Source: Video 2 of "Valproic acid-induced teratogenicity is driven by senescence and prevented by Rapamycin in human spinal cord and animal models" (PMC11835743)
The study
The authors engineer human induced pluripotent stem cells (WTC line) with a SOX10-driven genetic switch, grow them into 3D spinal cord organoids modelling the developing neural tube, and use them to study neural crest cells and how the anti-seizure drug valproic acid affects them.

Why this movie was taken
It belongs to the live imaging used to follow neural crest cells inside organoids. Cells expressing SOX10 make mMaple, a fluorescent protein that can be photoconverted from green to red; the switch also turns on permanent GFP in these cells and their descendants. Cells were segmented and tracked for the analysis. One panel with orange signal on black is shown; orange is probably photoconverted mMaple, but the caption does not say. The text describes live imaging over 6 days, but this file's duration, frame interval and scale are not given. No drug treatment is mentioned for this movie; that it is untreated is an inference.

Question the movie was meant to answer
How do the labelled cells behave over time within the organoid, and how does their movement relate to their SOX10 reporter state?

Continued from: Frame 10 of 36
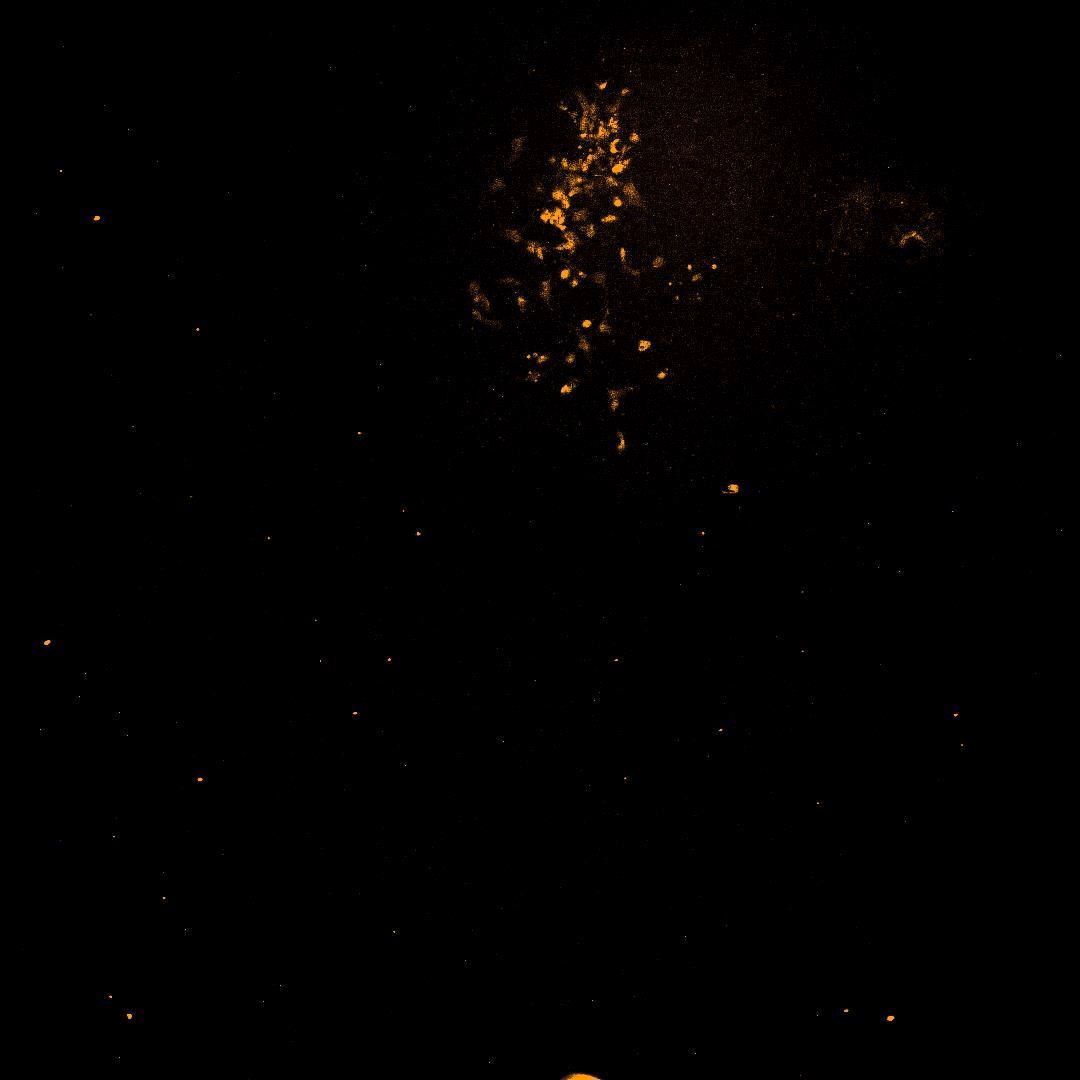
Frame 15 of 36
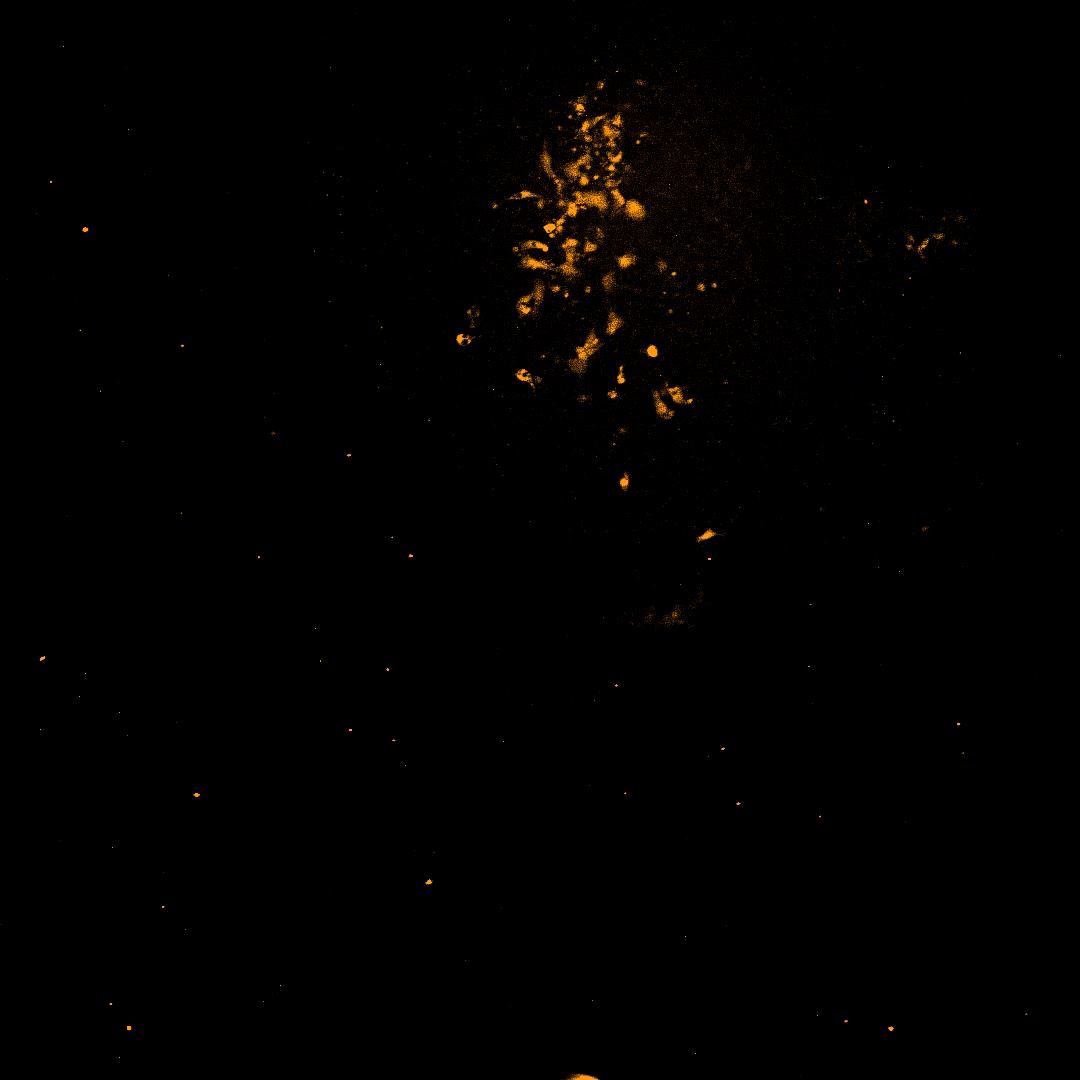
The front cell's stall was only temporary, and it is crawling outward again. It goes from a compact body to a thin spindle, then a small branched form, and ends as a tapered spindle beside a speck that had lain well ahead of it. It gains ground on that speck, so this is active migration. Frame 14 must be left out of this sequence, because its cells match a much later state. The presumed sister advances little beyond the drift. Specks around the organoid shift outward, perhaps as it grows or settles, so some outward displacement of cells is passive.

Behind the front, one cell stretches into a long spindle, and two adjacent bodies later occupy its place, through division or a neighbour's arrival. A faint, streaky object also appears beyond the leader. The companion recording (Video1) shows a few small labelled cells there, so it is probably cells entering the imaged depth or newly switching on the label.

Most cells end brighter and fuller. Cord cells gain about half again in signal above background, while the companion channel rises less and the specks do not brighten. This favours renewed photoconversion of mMaple over changed settings or a synchronous rise in SOX10 activity, although refocusing may contribute.

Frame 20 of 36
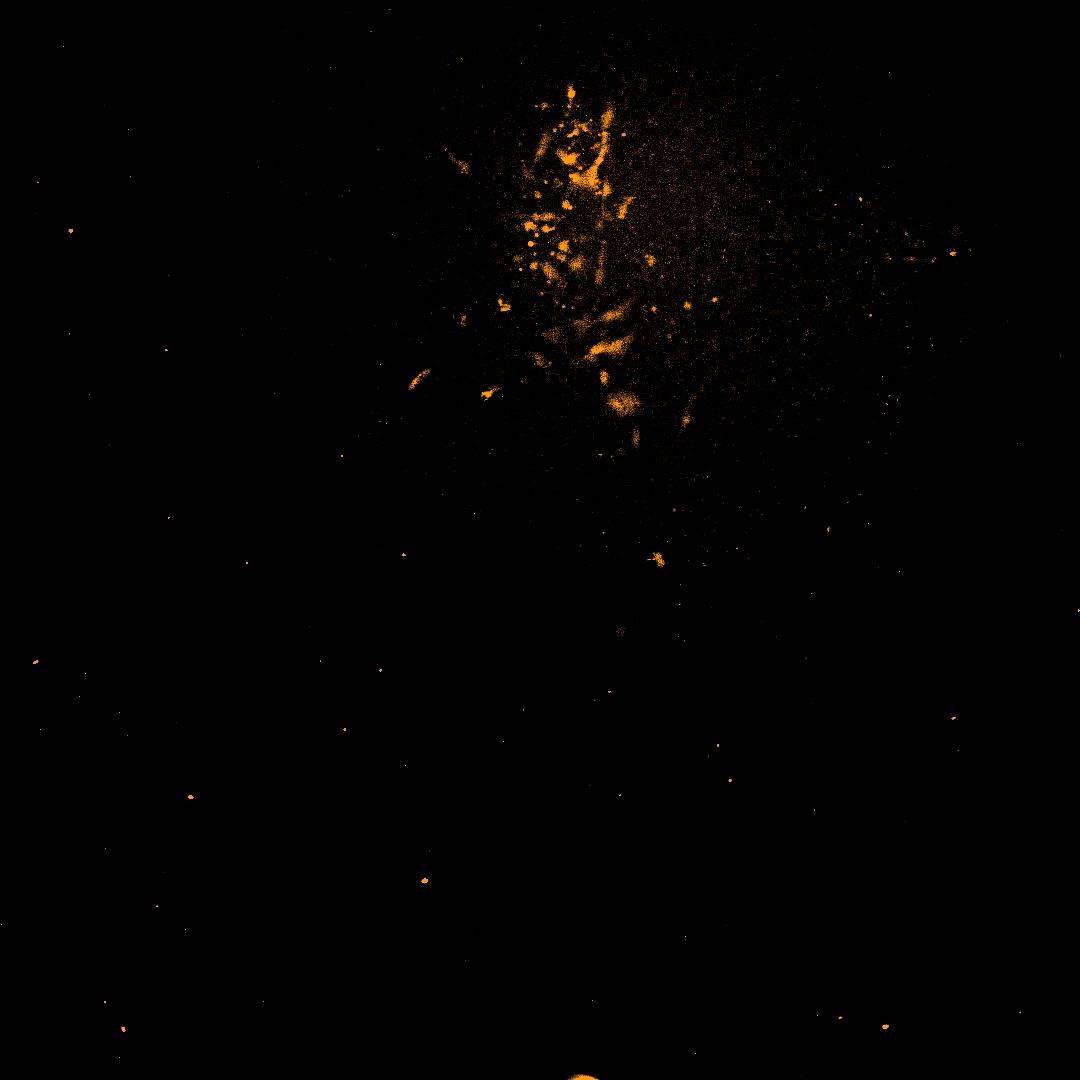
On the flank facing away from the second group, two labelled cells meet and separate, which looks like contact repulsion. They close in, form one body pierced by dark holes, then reappear as two cells that move apart, one outward as a slim spindle. In other systems, crest cells that collide withdraw protrusions and repolarise away from each other. Division of one vacuolated cell, with its neighbour lost from focus, could look similar.

The front cell turns rather than advancing: it swings sideways past its reference speck, with one quick step, then slows and becomes irregular. Its presumed sister first edges sideways, then probably retreats toward the cord, growing elongated and hazy. Net dispersal is therefore slow despite active crawling.

A round cell beside the cord stays put until the last step, when an irregular body replaces it, through respreading or fragmentation. Lower cord cells stretch out but dim as background noise rises, so the earlier fullness did not last; focus, imaging settings or mMaple loss could each contribute.

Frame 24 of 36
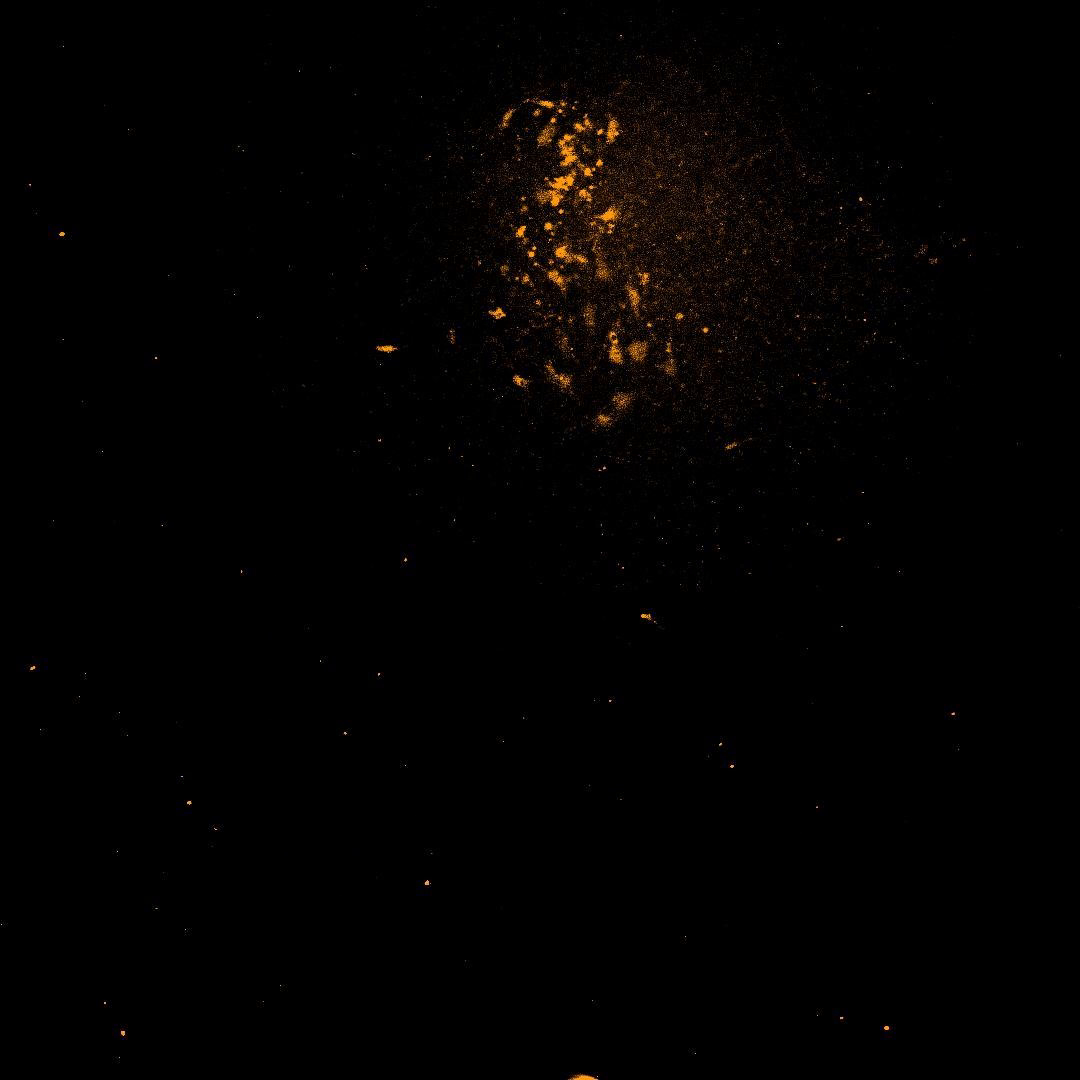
Labelled cells leave, turn and rejoin the cord, so their crawling produces exchange as well as net dispersal. On the flank, the outer cell of the separating pair first rounds up and slips back, then crawls outward as a spindle, fastest in the last step, while its partner stays near the cord. This late reversal points to repolarisation of the cell itself rather than continued recoil from contact. Higher up, an isolated cell moves out, turns back and stretches into a spindle at the cord's upper end.

The front cell resumes its outward course at an uneven pace, alternating between compact and elongated forms, while its presumed sister completes its retreat into the lower cord. Another cell seems to leave the cord's tip, then turns sideways and speeds up as a thin spindle.

The lower cord breaks into separate, blunter bodies. Small round bodies beside it only drift, as expected of non-motile fragments. Background haze rises across the neighbouring tissue, so dimness here cannot be read as SOX10 loss.

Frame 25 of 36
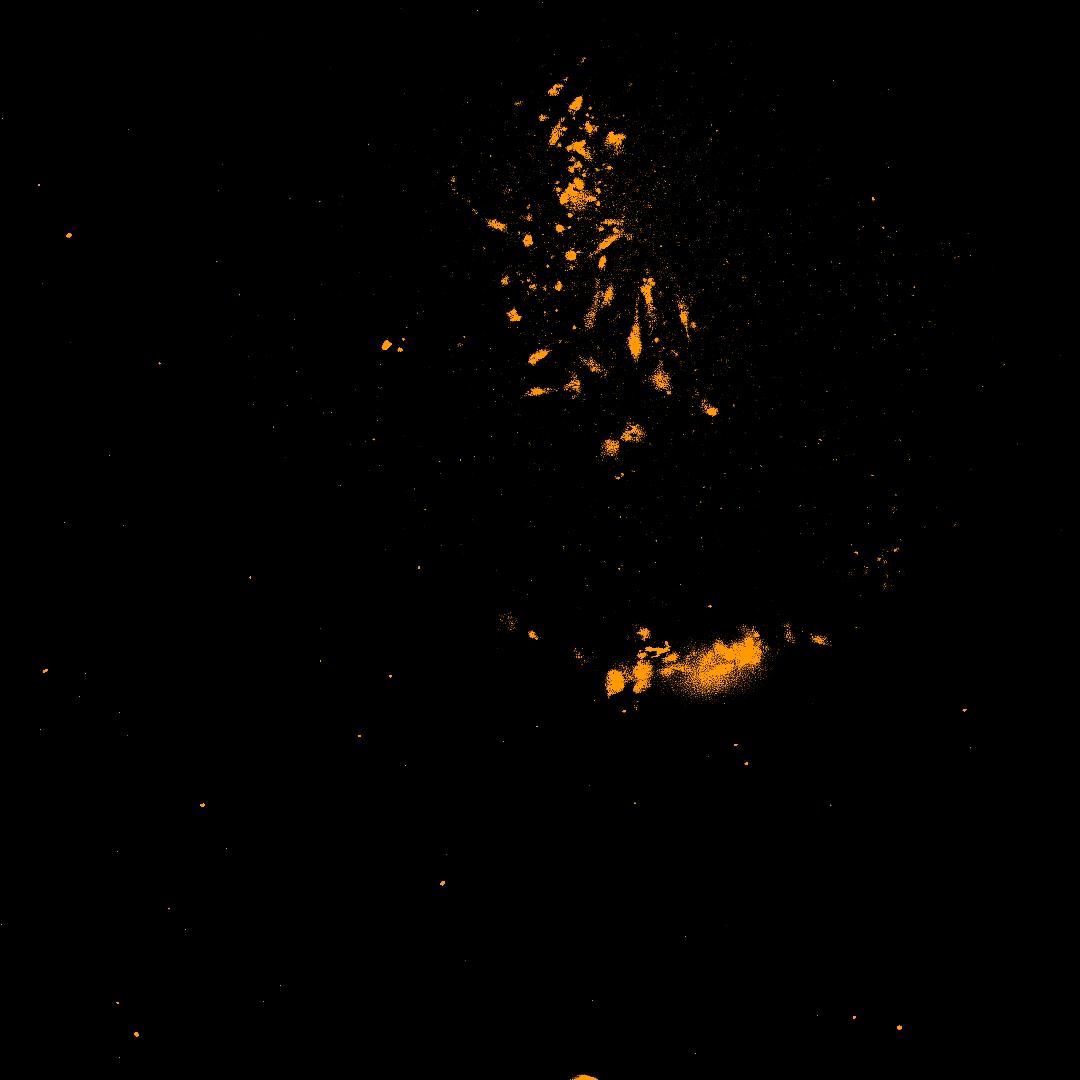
A dense population beyond the cord's lower end abruptly carries converted mMaple, most likely because it has just been photoconverted. The same cluster is already in view and about equally bright in the companion recording (Video1) over this step, and specks around the organoid keep their brightness, so arrival, refocusing or a change of gain does not explain the jump. Conversion acts only on mMaple already made, so these cells have probably been expressing from SOX10. The second group stays almost without converted signal although the companion recording still shows it; its cells may have stopped making mMaple, or the converting light may not have reached them.

The front cell has probably crawled on to the cluster's near edge. Frame 14, which is out of order and belongs in this interval, shows it stretched thin and farther out, and a thin bright body then lies close to that place.

The cord lengthens at both ends while specks outside only drift sideways, consistent with tissue spreading or reorientation. Its lower cells appear as sharp, tapered spindles, several aligned along the cord, so the blunter shapes I described earlier were probably partly blur. The outer flank cell stops its fast advance and becomes compact, with a small body on its cord-facing side, perhaps a retracting tail or a shed fragment.

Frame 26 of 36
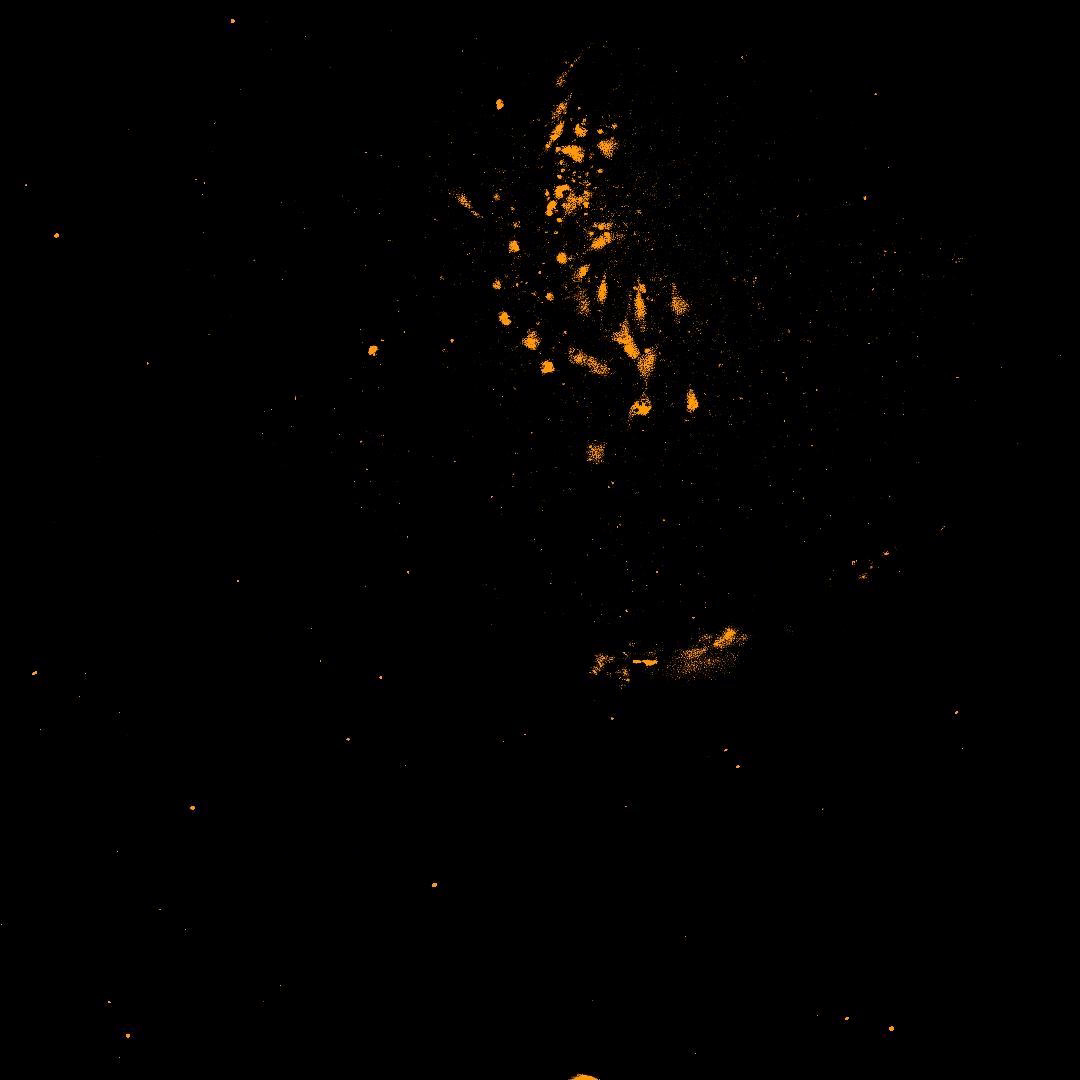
The labelled cells on the cord's flank and lower edge repolarise separately, some crawling out while others draw back. On the upper flank, a spindle that had a faint, thin process pointing away from the cord is probably the one now found farther out along that path. This fits the body following its leading process by actin traction and myosin contraction. At the lower edge, two adjacent cells part. One moves toward the cord and appears joined to a cord cell by a thin process, while the other only drifts and dims. Nearby tapered spindles round up and shift inward, probably by retracting protrusions. The outer flank cell stays stalled, and the small body beside it nearly vanishes, slightly favouring a retracting tail.

The dense population beyond the cord loses more than half of its converted mMaple signal while cord cells stay bright. The companion recording (Video1) still shows that cluster at similar brightness, so passage out of the imaged depth is not enough to explain the loss. Fast turnover of the converted protein, or death of the converted cells, is possible, though nothing here separates them. One flat body at its edge, probably the front cell, stays bright.

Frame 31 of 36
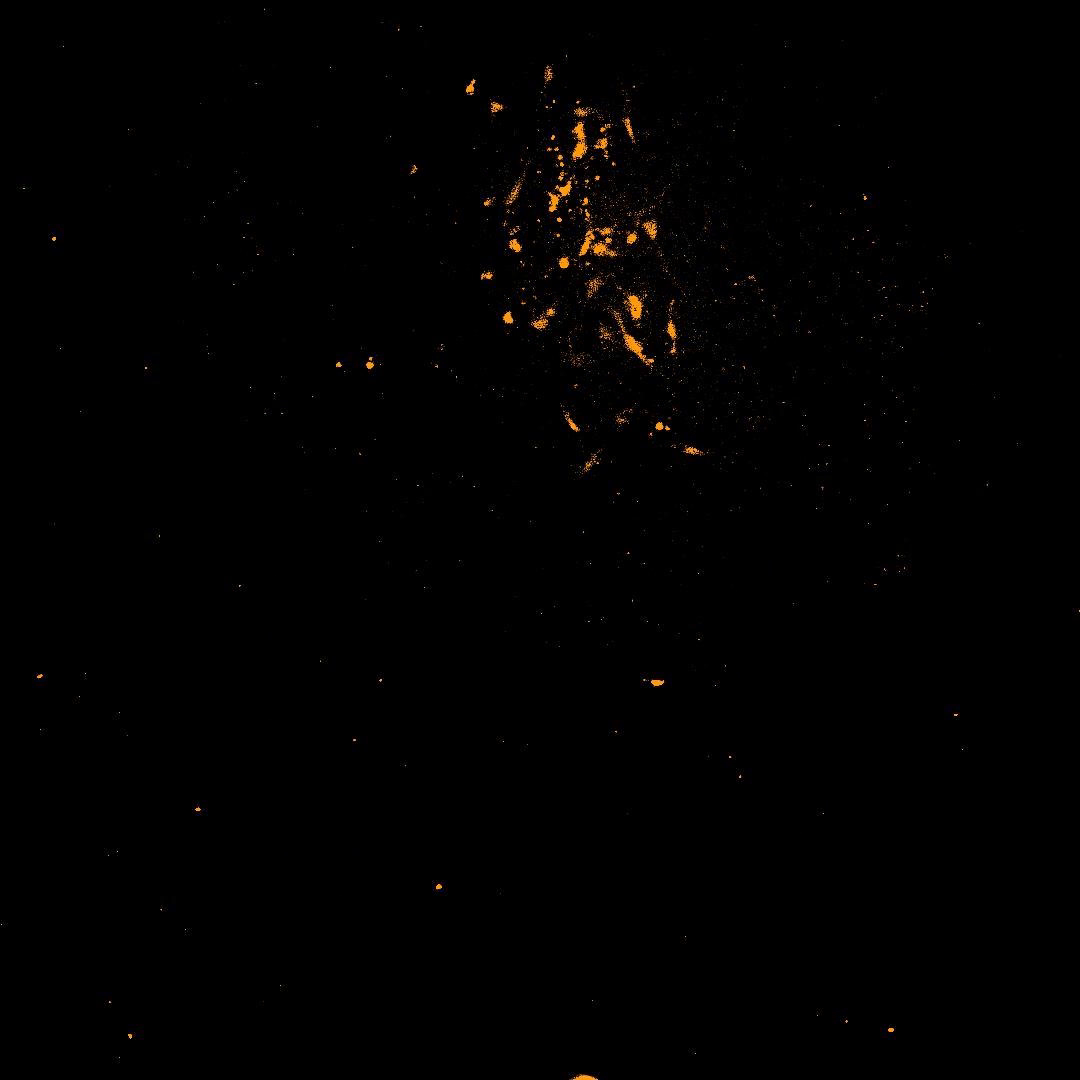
A labelled cell at the cord's lower edge has probably divided, and this time rounding comes first. The cell loses its thin link to the cord and becomes compact and fuller. Two touching bodies then replace it and move apart over two steps, one dimming and the other staying compact with a small fragment beside it. Cytokinesis would explain this order, and the companion recording (Video1) shows the same sequence, although one product may be dying.

Other cells keep crawling independently. On the flank facing the second group, a cell extends a long, curved process back along the cord; its body follows steadily, then shortens at the cord's edge, consistent with actin-led protrusion and myosin contraction. The opposite-flank spindle I described going outward reverses and returns step by step, while neighbours hold still. Two cells near the upper end instead move outward, then slow.

The dense population beyond the cord loses its remaining converted signal at the first step, although the companion recording still shows the cluster, increasingly blurred. The one flat, bright body left there is probably the front cell, which has stopped crawling: it creeps outward little faster than nearby debris.

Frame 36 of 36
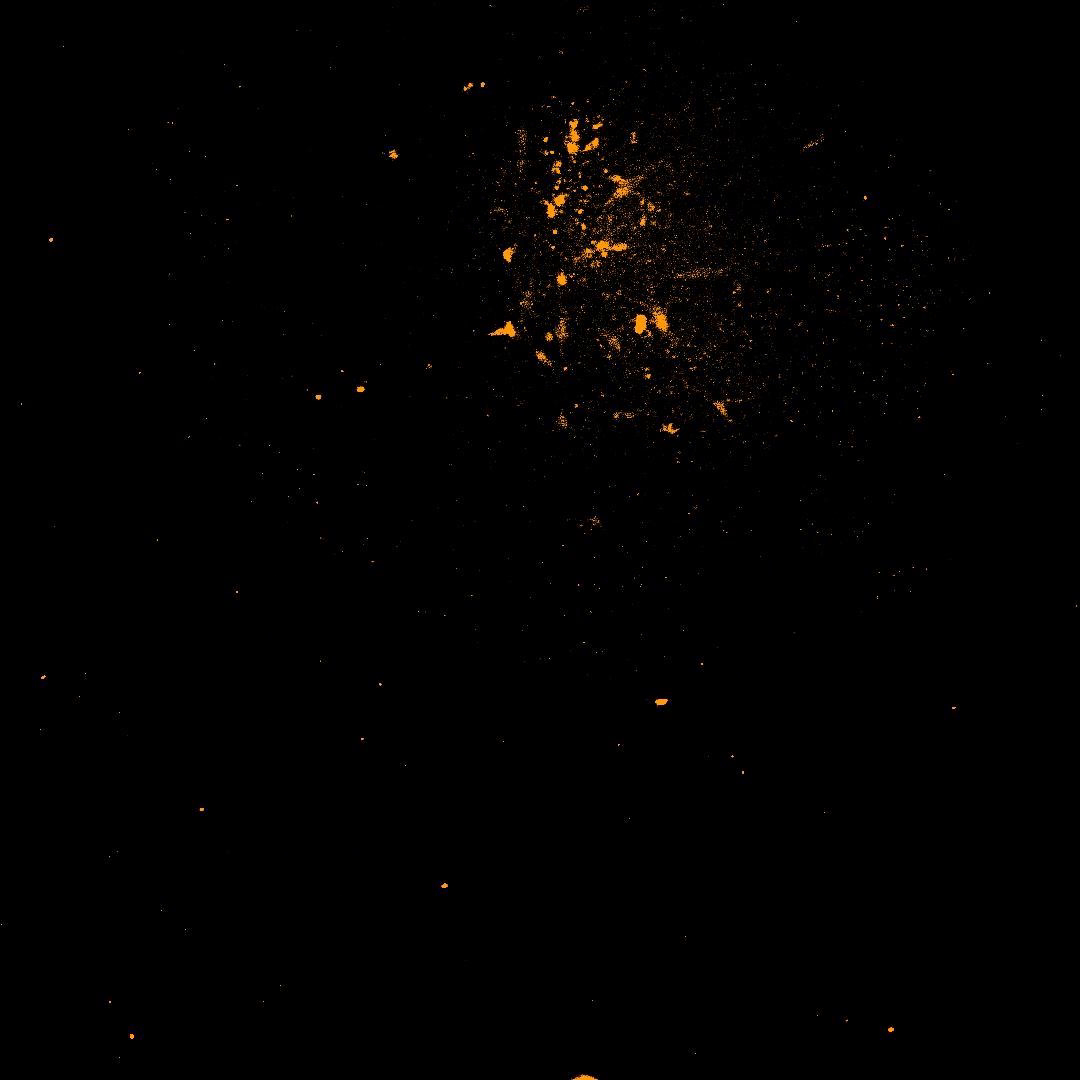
Labelled cells are still leaving the cord at the end, each on its own course. On the flank facing the second group, a cell moves out, turns and probably crawls on steadily as a thin, dimming spindle. From the cord's lower edge another heads straight out, fastest midway, then becomes compact and turns back toward the cord. It ends as a faint body nearer the cord, and the companion recording (Video1) shows it there, spread sideways with new processes, so the cell repolarised rather than left the imaged depth.

Contacts remain hard to judge. In the lower cord, two cells press into one mass and end as two bodies separated by a narrow gap, which favours contact and release over division. On the opposite flank, a crawling cell curves in and reaches a stationary round neighbour only in the last frame, so whether it would stay or recoil is unknown.

The upper knot persists, so dispersal remains partial, and the flat body far below the cord still hardly moves. Haze again rises beside the cord, and dimming of converted mMaple in single cells cannot be tied to SOX10 state.

